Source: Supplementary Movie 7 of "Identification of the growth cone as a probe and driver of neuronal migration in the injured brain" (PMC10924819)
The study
The authors examine the tip of the leading process of migrating neurons from the postnatal mouse ventricular-subventricular zone (V-SVZ), how it behaves with the extracellular matrix molecules chondroitin sulfate and heparan sulfate proteoglycans, and whether an implanted material can serve as a scaffold for these neurons in injured cortex.

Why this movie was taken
It is part of the culture tests of a gelatin-fibre nonwoven fabric before implantation. Cultured mouse neurons are filmed beside a gelatin fibre. Left panel, "Control": fibre without proteoglycan. Right panel, "Sdc2": fibre soaked in syndecan-2, a heparan sulfate proteoglycan. In the matching speed measurement the fibres were embedded in Matrigel containing chondroitin sulfate proteoglycan; this probably applies here too. The images are greyscale, apparently transmitted light, with no fluorescent marker visible. A pink label in each panel marks the gelatin fibre. The printed clock runs from 0 to 222 min, about 3 min per distinct image (inferred from the frame count). Scale bars 5 µm.

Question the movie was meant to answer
Do neurons next to a gelatin fibre move, in which direction and how fast, and does this differ between the control and Sdc2 fibres?

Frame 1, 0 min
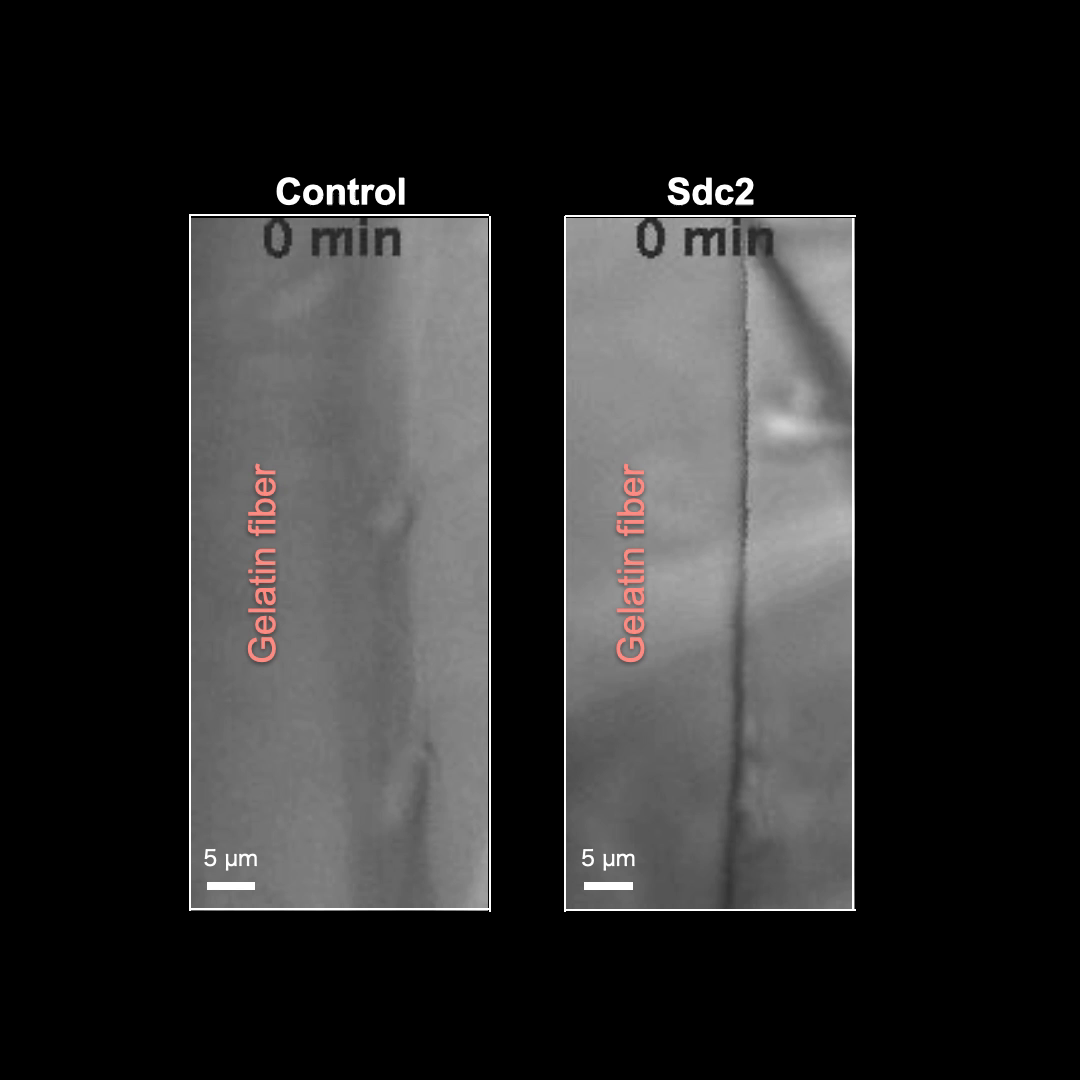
Young neurons born in the mouse V-SVZ are being tested for whether they can use a gelatin fibre as a track. From other work, these cells migrate in steps: a leading process extends with a growth cone-like tip that senses and grips the substrate, then actomyosin and microtubule motors pull the nucleus and soma forward while the rear detaches. Chondroitin sulfate proteoglycans, abundant in injured cortex and probably present in this Matrigel, generally stall growth cones. Heparan sulfate proteoglycans such as syndecan-2 can favour extension, in axons partly because both sugar types bind the receptor PTPσ with opposite effects. The movie asks whether syndecan-2 on the fibre helps neurons advance beside it.

At the start, the control fibre's margin carries two small, elongated bodies, each several micrometres long and lying roughly along the edge; these are probably neurons or parts of them, though without a marker their identity is uncertain. The Sdc2 fibre has a sharp border with faint, uneven material against its lower stretch that could be a cell, but no soma or leading process can be traced confidently. The oblique dark band nearby is probably another fibre. One frame cannot show movement, so direction, speed and any syndecan-2 effect remain open.

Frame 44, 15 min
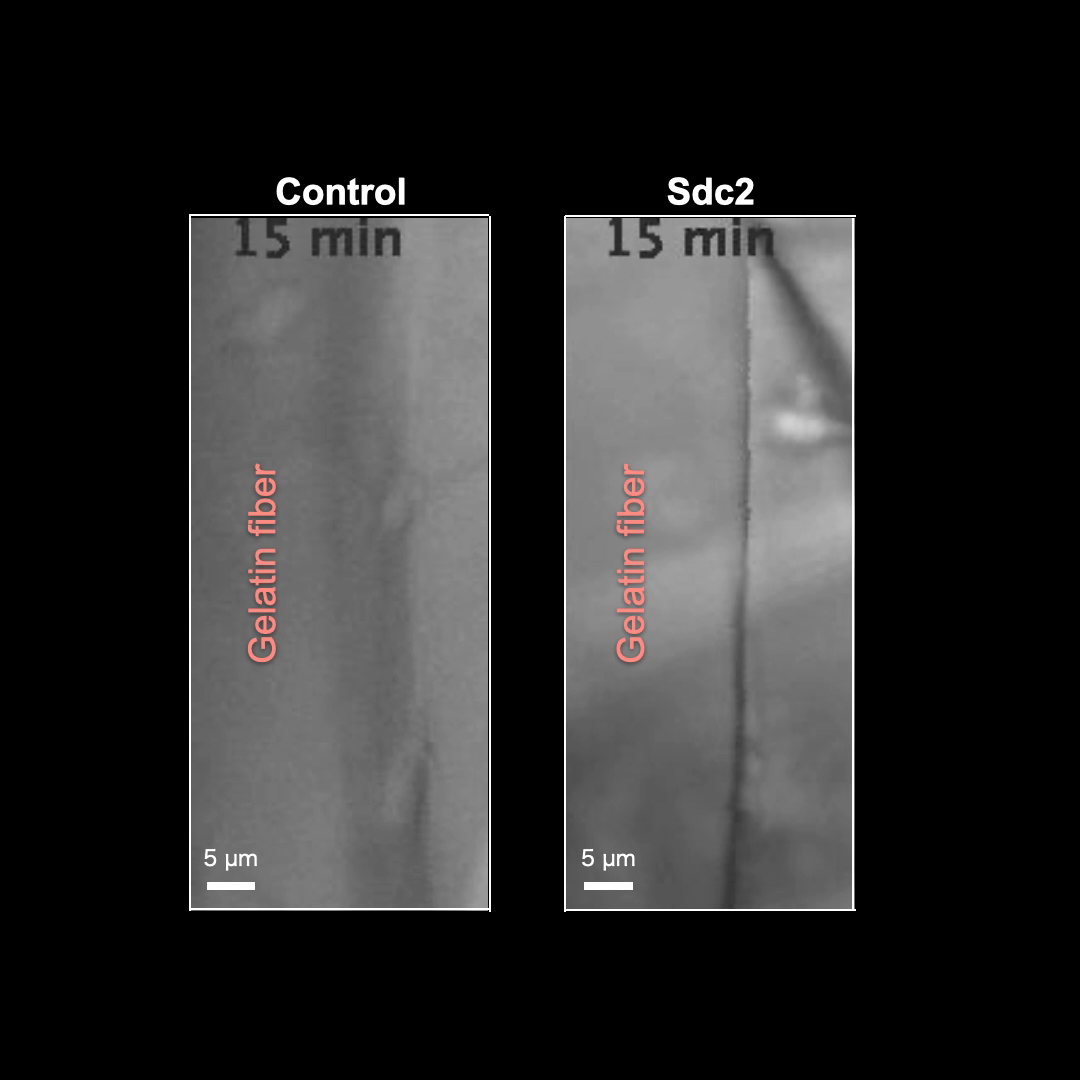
The neurons beside the two fibres have made little net progress, one to two micrometres at most in 15 min. On the control fibre, the lower elongated body keeps its place. The upper one changes outline and slides obliquely by 1-2 µm, still touching the margin, which is barely separable from shape change or a small focus shift. Near-stillness this long would fit saltatory migration, in which a neuron rests between somal jumps while its leading tip probes, but no tip is resolved here.

A blurred pale body over the control fibre shifts by about 2-3 µm, obliquely rather than along the edge, and stretches as it goes. It is probably a cell crawling in another focal plane.

Beside the Sdc2 fibre, faint material against the lower border changes texture without a clear advance. The bright body near the oblique band becomes more compact, which could be a cell rounding or a focus change. Neither fibre yet shows guided travel, so no syndecan-2 effect is evident.

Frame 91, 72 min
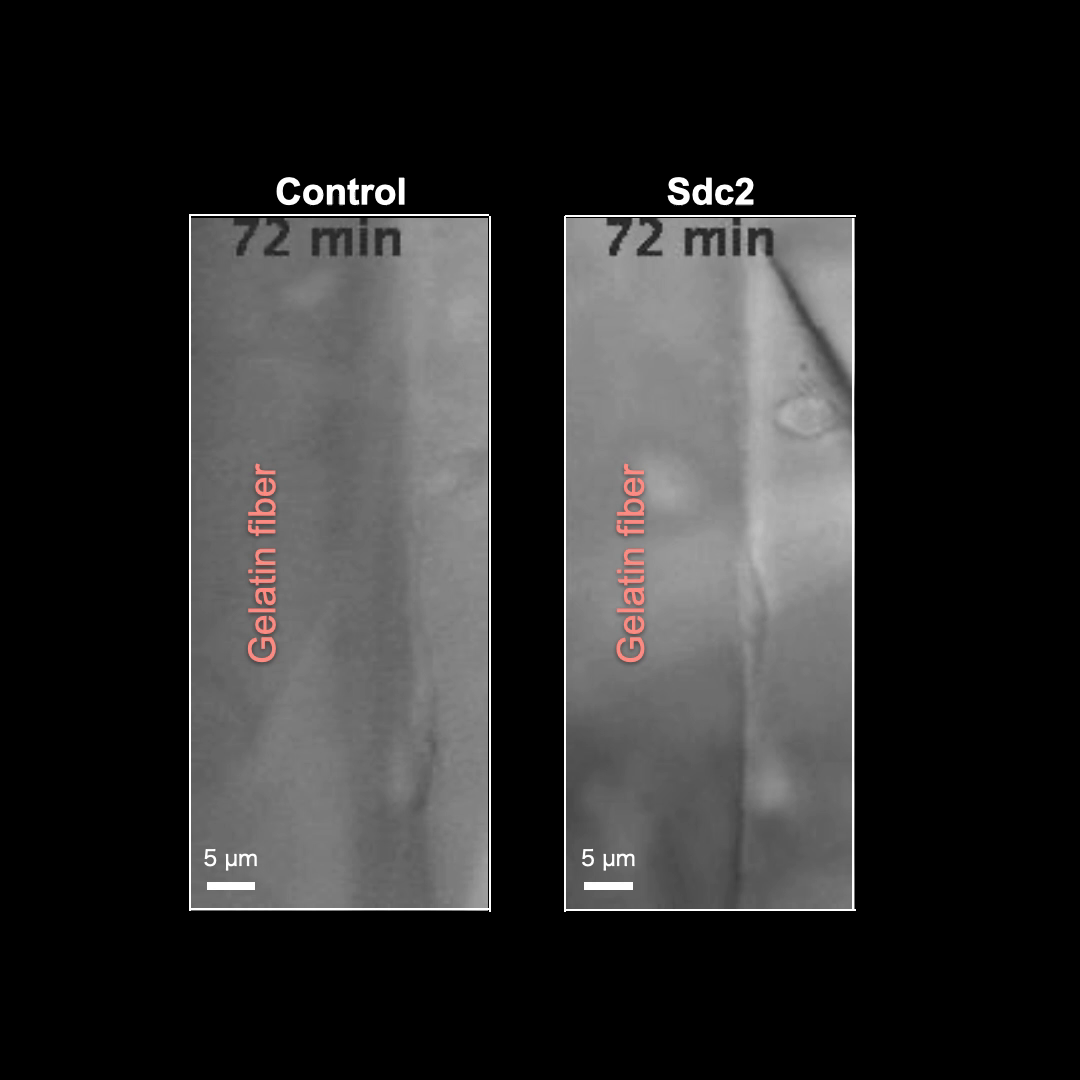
A neuron on the Sdc2 fibre is now migrating along its border in steps. A small spindle-shaped soma emerges at 33 min from the hazy material beside the pale body, probably its starting place. It slides about 3 µm toward the converging oblique fibre by 42 min, then waits. At 51-57 min a second swelling forms about 5 µm ahead, and between 57 and 60 min the soma moves 4-6 µm into it. In other neurons the leading process swells and takes in the centrosome before the soma follows (PMC7490296), so this looks like one somal jump. By 72 min the cell is a slender spindle about 10 µm long, 7-9 µm beyond where it emerged, while the pale body stays behind.

The upper control cell instead leaves its fibre. It glides some 5 µm off the margin into the gel, with a fine process pointing away, so plain gelatin does not hold it. The lower control cell only draws its rear forward about 2 µm. The pale cell over the control fibre crawls on another 4 µm by 21 min, rounds up, then runs back 6 µm at 36-45 min, so this culture can support fast movement.

The cell beside the oblique fibre sharpens into a rounded soma as focus improves; a curled projection above it gives way to small dots, perhaps a process retracting or beading.

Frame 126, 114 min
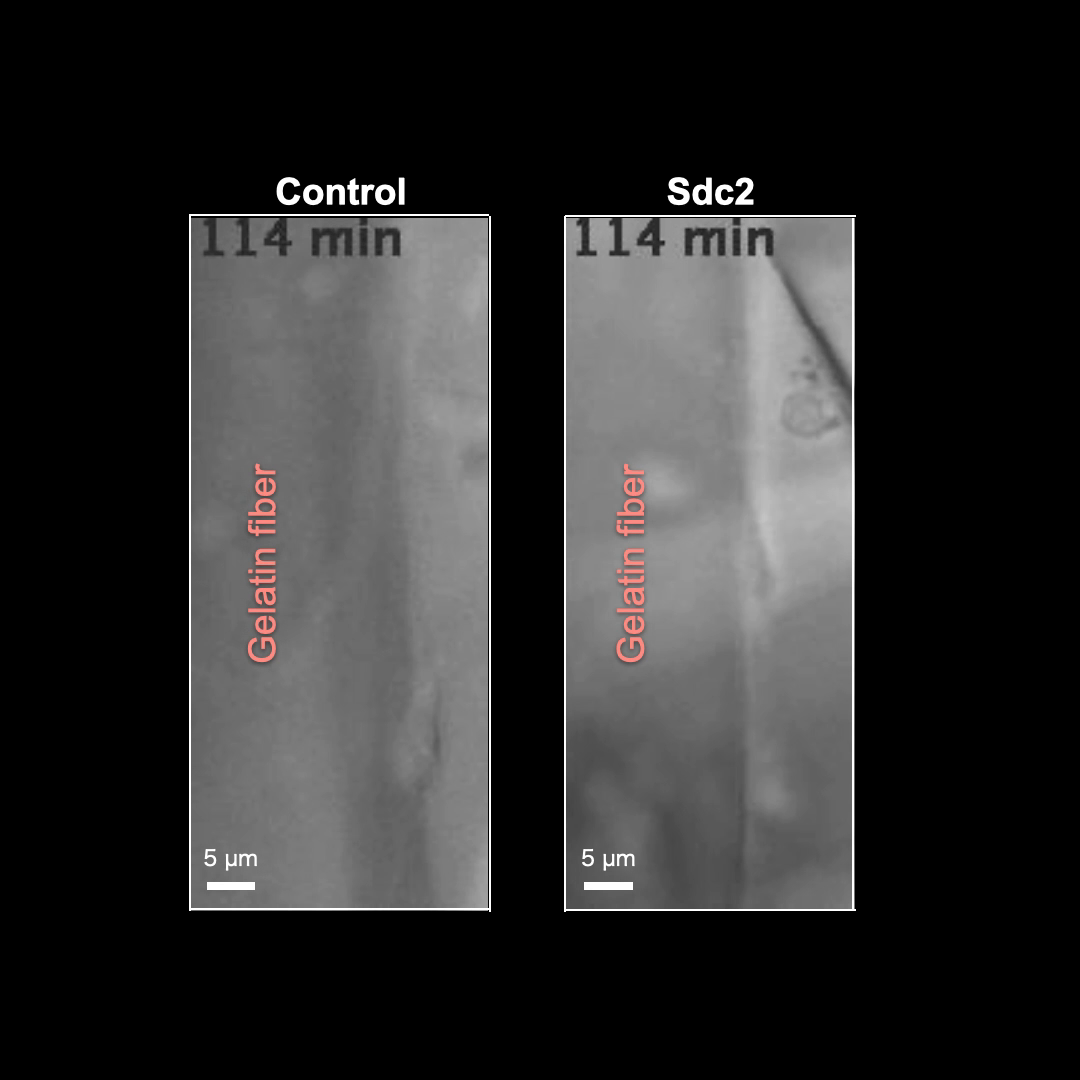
The Sdc2 cell keeps advancing and its rear catches up, while the control cell lags. The Sdc2 soma moves about 5 µm further toward the converging oblique fibre, roughly 7 µm/h, and its trailing end closes up by about 6 µm, so the slender spindle becomes short and broad. That is what a soma drawn toward its leading process, with its rear retracting, would look like, probably by actomyosin pulling. Most of this is done by about 105 min, and it has hardly moved since. The pale body below does not follow, and the band crossing the border stays in place, which argues against drift.

The lower control cell's rear moves about 2 µm in the same direction along its fibre as its outline widens, so plain gelatin does not block movement. The upper control cell, already off the margin, fades from view by about 100 min. The Sdc2 cell is the faster here by two- to threefold, although this compares single cells.

The cell by the oblique fibre stays put, now rounder and granular, with more dots above it. Process beading or early degeneration is possible; focus could also contribute.

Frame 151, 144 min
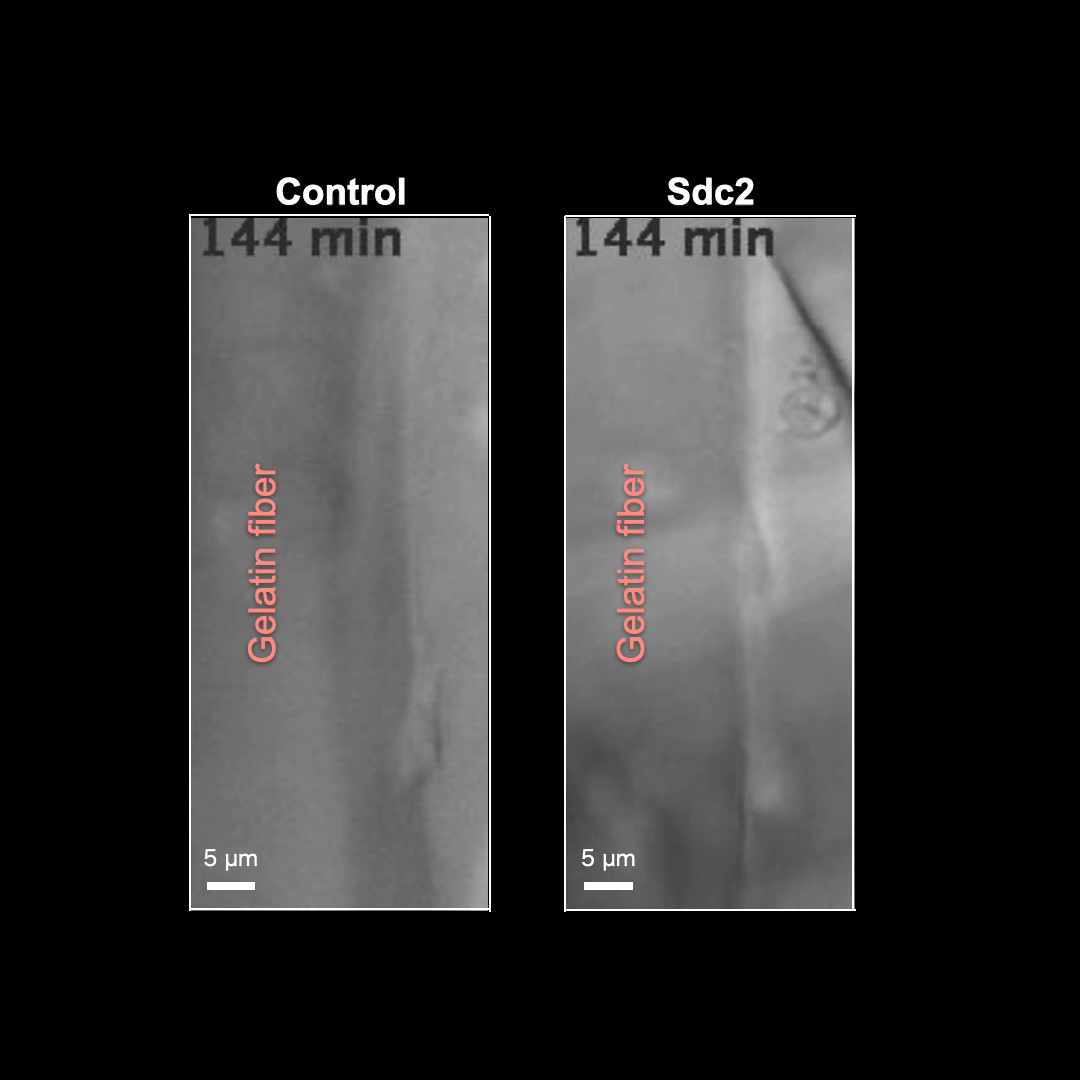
Both fibre-associated cells are mostly holding their places, with at most a micrometre or so of further creep the same way along their borders in 30 min. On the control fibre, the lower body's trailing end sits about 1 µm further forward and its outline is narrower, as a slow rear retraction would produce. The Sdc2 spindle advances by a similar, barely measurable amount while its outline blurs into the border. This fits the resting phase between somal jumps, but poor adhesion or slowing by chondroitin sulfate in the gel would look the same. Neither fibre shows a speed advantage here.

The pale body lower on the Sdc2 border now has a faint streak ahead of it along the fibre, possibly a process extending, though defocus could also create it.

The cell by the oblique fibre is the most active but does not travel: its surface becomes lobed and its interior rearranges within minutes. Cortical contraction or blebbing is likely, so it is still alive or only beginning to degenerate.

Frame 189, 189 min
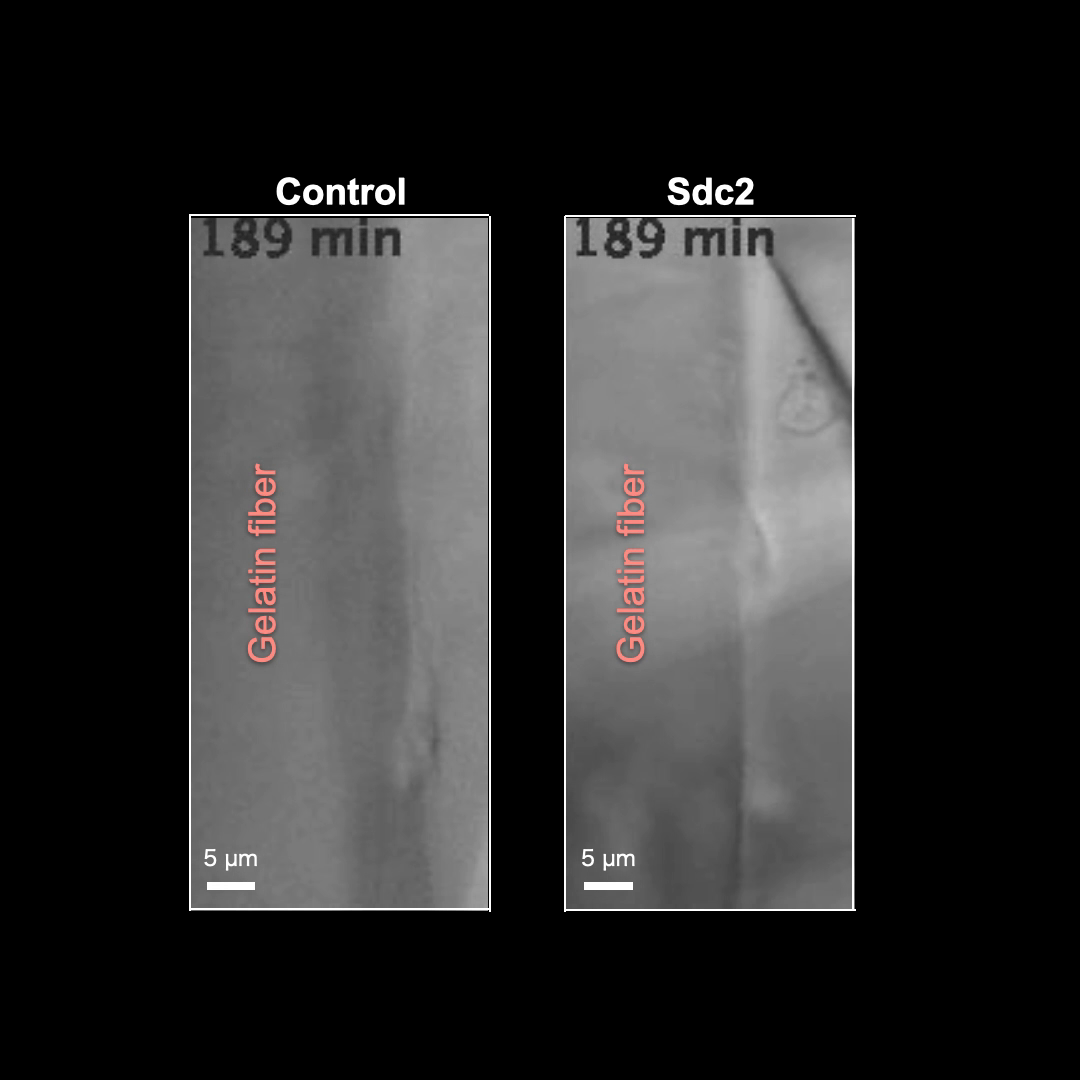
The Sdc2 cell takes one more small step and then rests. Between 147 and 150 min its trailing end draws up by 2-3 µm and its leading shoulder lies about 1 µm further along the border, where the bright band crosses. Neither end then advances measurably up to 189 min. A short somal step after some 40 min of rest fits slow saltatory migration, though focus may exaggerate its abruptness. The long pauses on either side leave weak traction, inhibition by chondroitin sulfate in the gel and declining health all possible.

The control cell takes no such step. Its lower end gives back about 1 µm of the roughly 5 µm gained since the start, so the fibre margin seems to offer it little firm traction, or its outline is simply fluctuating.

The pale body lower on the Sdc2 border has not moved and the streak ahead of it has faded, which weakens the idea of an extending process.

The cell by the oblique fibre has lost its lobes and become smooth, paler and finely granular, mostly after 180 min. Its cortex may have relaxed after blebbing, or it may be degenerating; focus could contribute to the paling.

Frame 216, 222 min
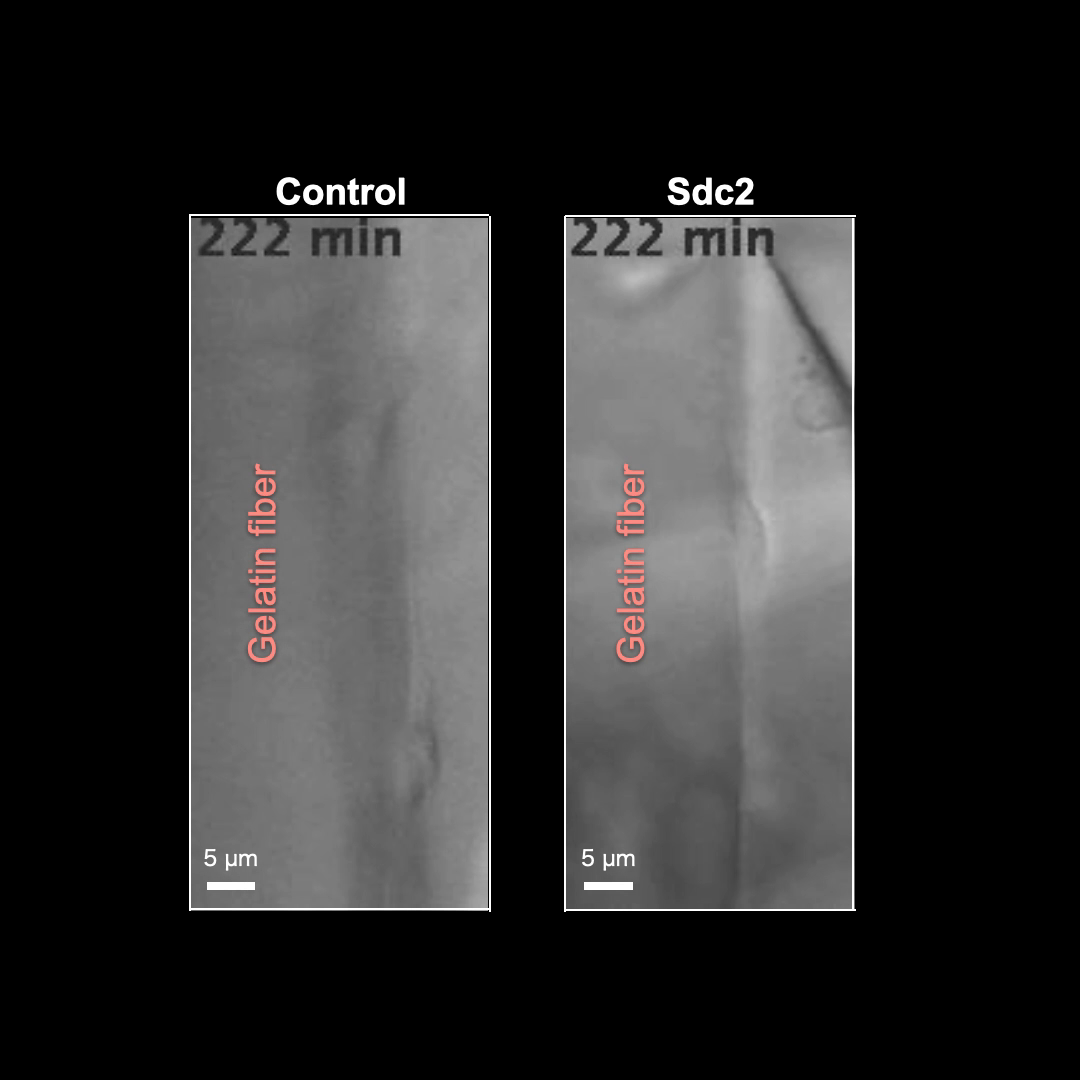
The cell on the Sdc2 fibre is still holding on but not travelling: neither end shifts by more than about 1 µm, and its profile against the border is almost unchanged. A fine line, roughly 10 µm long, appears ahead of it at 207-210 min and is gone by 213; this could be a process probing and retracting, or a focus change.

The control cell broadens without advancing, and its lower end again sits slightly further back. A streak reappears higher on that margin, perhaps another cell returning to focus.

Over the Sdc2 fibre, an oblique line that had been faint strengthens, and from 213 min a bright body swells on it. This is probably another neuron with its process coming into view across the fibre rather than along its edge.

The cell by the oblique fibre shifts 1-2 µm against it, mostly after 207 min, while the dots above barely move. Contact or adhesion is likely, and disintegration less so.

Overall, the Sdc2 cell keeps about 15 µm of travel since it emerged at 33 min and the lower control cell about 3 µm. That fits better traction on syndecan-2, but one unmarked cell on each border cannot establish the effect.

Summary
Young V-SVZ neurons normally migrate by extending a leading process, gripping the substrate at its tip, then pulling the soma forward in jumps. The cell on the Sdc2 fibre shows the jumps, although no growth cone is resolved. It emerges at 33 min, slides about 3 µm and waits until 57 min while a swelling forms ahead of it. The soma then moves 4-6 µm into that swelling within about 3 min. From 72 to about 105 min it advances some 5 µm more and its rear closes up, probably by actomyosin contraction. It rests, takes a last step of 2-3 µm at its rear near 150 min, and then stays where a bright band crosses the border.

The two control cells behave differently. The upper one glides off the margin into the gel by 72 min and later fades from view. The lower one stays, drawing its rear forward by about 5 µm up to 144 min and then slipping back almost 2 µm. A pale cell over the control fibre crawls several micrometres, rounds up and runs back by 45 min. A rounded cell beside the oblique fibre becomes lobed near 144 min, smooth by 189 min, and pressed against that fibre by 222 min.

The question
The cells that stay on the two borders move along their fibres in the same direction. The Sdc2 cell covers 12-14 µm between 33 and 114 min, about 10 µm/h, and about 15 µm by 222 min, near 5 µm/h with its rests. The lower control cell averages about 2 µm/h up to 144 min and keeps roughly 3 µm overall, under 1 µm/h; the upper one leaves its fibre. For comparison, V-SVZ neuroblasts in slices of injured neonatal cortex average about 14 µm/h (PMC13542502), so the Sdc2 cell is near that range while it is moving and the control cell is nearly paused. The difference favours Sdc2, but one or two unmarked cells per condition cannot establish a syndecan-2 effect.

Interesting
First, a swelling forms about 5 µm ahead of the Sdc2 soma at 51-57 min, and the soma then jumps into it. In other migrating neurons the centrosome enters such a swelling before the soma follows (PMC7490296). Confidence is moderate for the sequence and low for the mechanism. Imaging the centrosome and nucleus on both fibres, with myosin II or dynein inhibited, would show whether syndecan-2 makes jumps more frequent or longer.

Second, the upper control cell leaves its fibre sideways, with a fine process pointing into the gel. Plain gelatin may be less adhesive than the gel around it, so syndecan-2 might help partly by keeping cells on the fibre. Confidence is high for the departure and low for the cause. Counting departures of Dcx-labelled neurons from both fibres, with and without heparinase, would test this.

Third, the Sdc2 cell slows and finally stops where a bright band crosses its border. If the band is another fibre, a crossing could offer competing adhesion sites; chondroitin sulfate in the gel or failing health could also stall it. Confidence is low. Tracking labelled neurons at many crossings in three dimensions, with and without chondroitinase ABC, would separate these.

